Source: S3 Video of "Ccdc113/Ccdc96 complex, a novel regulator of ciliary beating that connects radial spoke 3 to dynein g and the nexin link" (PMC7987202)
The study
The authors study two conserved coiled-coil proteins, Ccdc96 and Ccdc113, in the ciliate Tetrahymena thermophila, using gene deletion, high-speed video, biochemistry and cryo-electron tomography of cilia.

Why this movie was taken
It records cilia on living CCDC96-coDel cells, in which CCDC96 was disrupted in the macronucleus by targeted DNA elimination (co-Deletion). Companion videos show wild-type (S1), CCDC113-KO (S2) and DRC3-coDel (S4) cells. Transmitted-light greyscale image with no fluorescent marker; 63x oil lens, high-speed camera, recorded at 200 frames/s. Cells were in culture medium mixed with a Ficoll solution, between slide and coverslip. Single panel, 250 by 250 pixels, part of a cell in view. The file has 606 frames. The first and last frames show different views; whether this is a cell moving or rotating, or separate clips joined, is not stated. No clock or scale bar is visible in the two frames seen; playback speed is not stated.

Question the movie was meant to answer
How do the cilia of cells lacking CCDC96 move through their beat cycle (waveform, amplitude and frequency)?

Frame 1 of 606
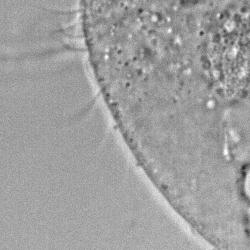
The cell is a Tetrahymena whose cilia drive swimming. Each cilium grows from a basal body in the cortex and contains a 9+2 microtubule axoneme. In wild-type Tetrahymena, dynein motors slide neighbouring doublets, and radial spokes and nexin links help restrain and time that sliding. The result is a fast, extended power stroke and a more bent recovery stroke close to the cell surface, with neighbouring cilia slightly out of phase. This cell has CCDC96 disrupted, so the movie tests whether dyneins are still coordinated without this conserved coiled-coil protein. The DRC3 companion movie suggests that the authors suspect a connection with the nexin-dynein regulatory complex.

The mutant still assembles cilia: several slender shafts project from one stretch of the cortex, some nearly straight and others gently curved, with a more isolated curved one farther along. Their differing shapes could be different beat phases, but one frame cannot show movement, amplitude or frequency. The apparently bare flank need not lack cilia, because only those near the focal plane give contrast. The smooth cell edge and granular, vesicle-filled cytoplasm suggest an intact cell; the large rounded body deeper inside is probably a vacuole. Ficoll probably slows swimming and adds viscous load on each stroke.

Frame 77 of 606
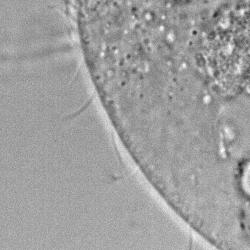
The CCDC96-disrupted cilia are motile, and their dyneins can still bend the axoneme in alternating phases. On the flank that looked bare, the first projecting cilium sweeps down toward the lower flank, lies almost flat along the cortex, drops from view, lifts off again as a small dark tip and now projects in a posture like the first. That is one beat in about 0.19 s, or roughly 5 per second. The cytoplasm drifts only slightly, so the shafts are beating rather than being carried by the cell. The extended shaft sweeping down is probably the power stroke, so the lowered shafts end it; the dark tip is probably a recovering cilium seen nearly end-on, since recovery in Tetrahymena runs in a different plane (PMC6208767).

Two cilia farther down pass through the same postures, each about 30 ms after the one before, so in this first round the raised posture travels along the flank in the direction of the stroke. When the cycle starts again, the first and third lift their tips almost together while the middle one still lies low, so the order is not kept. The longest straight streak barely changes and is probably not a beating cilium.

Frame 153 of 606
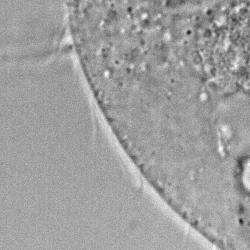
The CCDC96-disrupted cilia keep cycling, so their dyneins still switch between bends without this protein. At the site where a shaft projected before, the cilium leans along the cell flank, is pressed close to the cortex, lifts as a dark tip, projects faintly again and is low once more. This is a single beat of about 0.14 s, roughly 7 per second and faster than the one before, so the rhythm of one cilium is not constant.

The cilium next down the flank is late: it lies flat until its tip lifts, about 60 ms after its upper neighbour's, and does not lift again in this stretch. The third one lifts again after about 0.15 s. Their staggering therefore is not a fixed wave.

The lowered shafts all point toward the same end of the cell, suggesting that the basal bodies keep a shared orientation and the beat remains asymmetric. Cytoplasmic granules shift only slightly, much less than the ciliary tips. Subtle defects in bend amplitude, as might follow from mistimed dyneins, cannot be judged here.

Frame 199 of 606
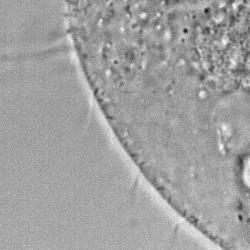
The CCDC96-disrupted cilia complete another two-stroke cycle here, but neighbours do it at different rates. The upper mid-flank cilium starts lowered along the cell and nearly vanishes. It reappears as a small dark point off the cortex, extends as a curved shaft, sweeps down as a long arc and ends lowered again. The point is probably the tip of a cilium seen nearly end-on, as expected if recovery swings the shaft out of the focal plane. From its previous tip lift to this one takes about 0.13 s, or 7 to 8 beats per second.

The neighbour farther down lifts its tip about 20 ms earlier this time, but its own cycle has taken about 0.2 s, or 5 per second. Two cilia with unequal periods cannot keep a constant lag, so this offset is passing rather than settled metachrony. Still farther down, a cilium that had just swept down is held as a short lowered shaft for about 0.1 s without lifting again; it may be paused at the end of its stroke, or partly out of focus.

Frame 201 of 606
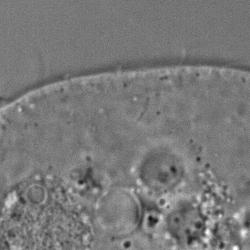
The movie now turns to another cell, or a very different view of the same one, so no beat can be followed across this change. The whole outline, vacuoles and granules are replaced within about 5-10 ms, far too fast for a cell in Ficoll to rotate; this is almost certainly a join between clips. Beat timing has to start again here.

The new cell, presumably also CCDC96-disrupted, carries cilia too. A faint shaft stands off one shoulder of the convex flank, and a short stub, perhaps a cilium partly out of focus, projects near its crest. A thin curved line overlying the cytoplasm may be a cilium on the cell face turned toward or away from the lens. The evenly spaced dots under the membrane are probably cortical structures such as basal bodies or mucocysts. Deeper, rounded compartments holding dark particles are probably food vacuoles, suggesting that this cell has been feeding. One still view says nothing yet about its beat.

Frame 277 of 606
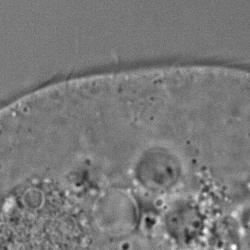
Cilia on this second cell also beat, so bending without CCDC96 is not peculiar to the first cell. The crest cilium rises from a short stub to an upright shaft and swings into a long slant three times, at intervals of about 0.08 and 0.06 s, or roughly 12 to 17 beats per second. That is about twice as fast as a typical beat in the first cell. The vacuoles and granules drift together only slightly, so cell movement cannot explain it.

Nearer the shoulder, another cilium arches off the cortex, stands as a curved shaft and swings over, and does so again only about 0.125 s later, or 8 per second. Cilia on one cell are therefore dividing time differently, and their phase offset must keep changing; this is not a stable metachronal wave. Shoulder cilia now lie low along the flank while the next one projects.

The thin line over the cytoplasm stayed in place, then faded, which weakens my guess that it was a beating cilium.

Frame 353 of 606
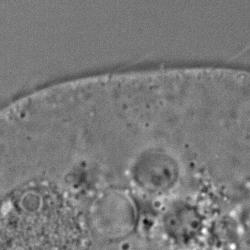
Cilia on the second cell now show a stroke clearly, so dyneins lacking CCDC96 can still drive a nearly erect shaft over in a wide swing. A crest cilium stands off the cortex with its tip curved back toward the shoulder, and within about 0.02-0.03 s it leans long and straight the other way. A tip trailing an advancing base fits a power stroke against viscous fluid, and the lean matches that of the other lowered shafts, so the power stroke probably points away from the shoulder. The power-stroke shaft is described as basically straight in wild type (PMC12399478); the trailing tip could be late straightening or only Ficoll drag.

While that crest cilium stood, a shoulder cilium was also raised, with a lower one between them that rose about 40 ms later; now most lie low and only short or slanted shafts show. The vacuoles and granules barely shift, so the cell did not carry these shafts. Whether the swing is smaller than in wild type cannot be judged here.

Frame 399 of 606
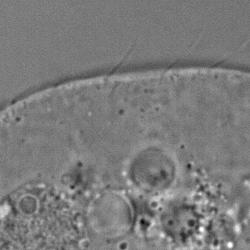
The second cell's crest cilia keep repeating a recognisable beat, so dyneins lacking CCDC96 can keep cycling. One crest cilium rises from a stub, stands with its tip curved back toward the shoulder, swings over into a long slanted shaft, lowers, and rises and slants again. Raised to slanted takes about 0.02 s and the return to standing about 0.06 s, as expected of a quick power stroke and slower recovery. The cycle lasts about 0.08 s, or 12 to 13 beats per second.

In the first round the raised posture passes from the crest to the next cilium and then to one nearer the shoulder, with lags of about 15-20 ms, so the wave ran opposite to the power stroke. In the second, the crest cilium and its neighbour rise and slant together. The neighbour has caught up because its cycle took only about 0.06 s. This is what separate rhythms would produce, and it suggests that the cilia are only loosely coupled.

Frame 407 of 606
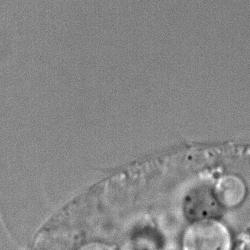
The movie now moves to what is probably a third CCDC96-disrupted cell, after a blank break, so no stroke carries over and beat timing starts again. The break also supports my reading that the earlier jump was a join between clips.

This cell also builds cilia without CCDC96. Near the crest a slender shaft lies almost flat along the cortex, and farther down the sloping flank another leaves the surface at a shallow angle. Faint lines off the lower flank may be more cilia, mostly out of focus. No shaft clearly stands erect, but low cilia could be ending a power stroke or in recovery, so one still cannot show a reduced bend.

The short, closely spaced bodies beneath the membrane are probably docked mucocysts or basal-body structures. The large compartment holding dark particles is probably a food vacuole, so this cell too has apparently been feeding.

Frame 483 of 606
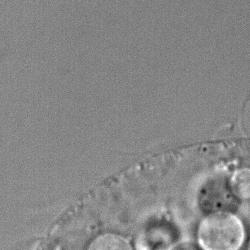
Cilia on this third cell beat too, so its shallow shafts were only one phase of a larger stroke. Beyond the crest, a shaft stands up, slants, sinks to the cortex and stands again at about the same site, three times in all at intervals of about 0.08 s, or 12 beats per second. On the mid-flank, a small dark tip lifts off the cortex, unfolds into a curved shaft with an upturned end and then lies flat, probably as a power stroke ends. It repeats this about every 0.07 s, or 14 to 15 per second; the tip is probably a recovering cilium seen nearly end-on.

The mid-flank cilium thus beats faster than the crest one, so their combined postures keep changing instead of repeating as an orderly wave. The vacuoles and granules slide together toward the crest side, opposite to the lowered shafts. Continued thrust in Ficoll could produce this, but so could fluid drift, so propulsion is not established.

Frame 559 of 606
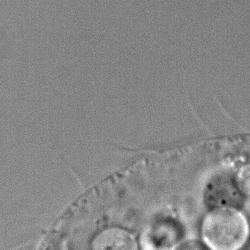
The third cell's cilia keep cycling without CCDC96, but their shared timing is loose. Near the crest, two neighbouring shafts stand, slant and sink together three times, so these close neighbours beat nearly in phase, at intervals of about 0.07 and then 0.095 s. On the mid-flank, a small dark tip lifts off the cortex and unfolds into a shaft lying flat three times, at intervals of about 0.07 and then 0.06 s. The tip is probably a recovering cilium seen nearly end-on, and the flat shaft one ending its power stroke.

As the crest slows and the mid-flank quickens, their order reverses. The mid-flank tip lifts about 15 ms after the crest pair stands in the first two rounds, but about 20 ms before it in the third. Nearby cilia can still move as one while a more distant site slips past them, so coupling seems local. Mistimed dyneins could give each cilium an uneven period. The organelles' slow shared drift continues.

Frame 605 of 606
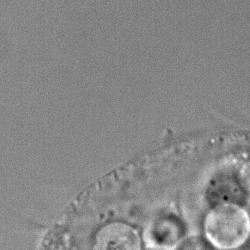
The third cell's crest cilium completes a full beat, so axonemes lacking CCDC96 can still run a two-stroke cycle. From upright it swings to a slant within about 0.02 s, then sinks slowly and is nearly flat about 0.06 s after standing. A small dark tip then lifts off the cortex, probably a recovering cilium swinging out of focus. A standing shaft with a back-curved tip follows, about 0.045 s after the flat posture, and leans over again. The whole beat takes about 0.11 s, or 9 per second, slower than its previous ones. The first part of the power stroke is therefore still quick, but its end is drawn out, so the stroke as a whole is no shorter than the return.

The mid-flank cilium goes from raised tip to flat shaft and back in about 0.085 s, also slower than before. Its tip lifts about 40 ms after the crest stands in one round and about 20 ms after in the next, so the phase lag is still shifting. A cilium low on the flank stands again only about 0.16 s after one last stood at that site, or 6 per second. CCDC96 loss leaves the cilia motile but without a common rhythm along this cell.

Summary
The movie shows Tetrahymena swimming cilia without intact CCDC96. Each beat needs dyneins to slide axonemal doublets in alternating sets, and the axonemes still do this. The movie joins views of probably three cells (frames 1-199, 201-399 and 407-605), each about 0.5 s, with every second frame a repeat.

In the first cell, mid-flank cilia sweep down, lie flat, lift as a dark tip and extend again at only 5 to 8 beats per second (1-199). In the second, crest cilia swing from upright to slanted in about 0.02 s and repeat at 12 to 17 per second, while a shoulder cilium makes about 8 (by 277 and 399). In the third, the mid-flank beats at about 14 per second, the crest at 9 to 14 and a low-flank site at about 6 (407-605).

The phase order of neighbours changes from beat to beat. Shafts end the power stroke lowered along the flank, and recovery partly leaves the focal plane. Organelles drift slowly opposite to the lowered shafts in all three cells.

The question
Cilia lacking CCDC96 remain motile and keep a two-stroke cycle, but their frequency is low and uneven: roughly 5 to 17 beats per second, differing between cells, between sites on one cell and between beats of one cilium. In the wild-type companion movie the whole flank in view shares nearly one rhythm, with orderly waves of about one beat per 22 frames. That is about 9 per second if it too was taken at 200 frames/s, but its lamp flicker suggests 400, which would make it about 18. Only with the faster recording would most of the mutant rates be slower. Elsewhere wild-type Tetrahymena cilia reached about 42 per second (PMC9776847). The clearest difference here is the lost common rhythm, which does not depend on the recording rate. Waveform is recognisable, with an upright shaft whose tip trails and a drawn-out end of the stroke in the third cell (553-579). Amplitude remains unmeasured: some shafts swing widely (327-337), and others stay short (155-199), perhaps because they leave focus.

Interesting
Phase lags slip because neighbours have unequal periods, as in the second cell, where a faster cilium catches up with the crest by 395, and in the third, where the mid-flank overtakes the crest pair between 521 and 553. CCDC96/113 contacts the nexin-dynein regulatory complex (PMC10504270), so its loss could make dynein switching irregular inside each cilium and so weaken hydrodynamic coupling. Confidence is moderate for lost synchrony, low for the cause. Phase tracking in wild-type, mutant and rescued cells, at several viscosities, would test this.

The three cells differ about twofold in rate. Tetrahymena mutants lacking Cfap91 beat faster near the anterior end (PMC9776847), so body region could explain part of it; incomplete loss of CCDC96 is another possibility. Confidence is low. Filming identified regions of one cell would separate these.

The third cell's crest cilium begins its stroke quickly but sinks slowly, so the stroke lasts at least as long as the return. Dyneins may switch off late, but out-of-plane recovery makes confidence low. Three-dimensional tracing would measure each phase.

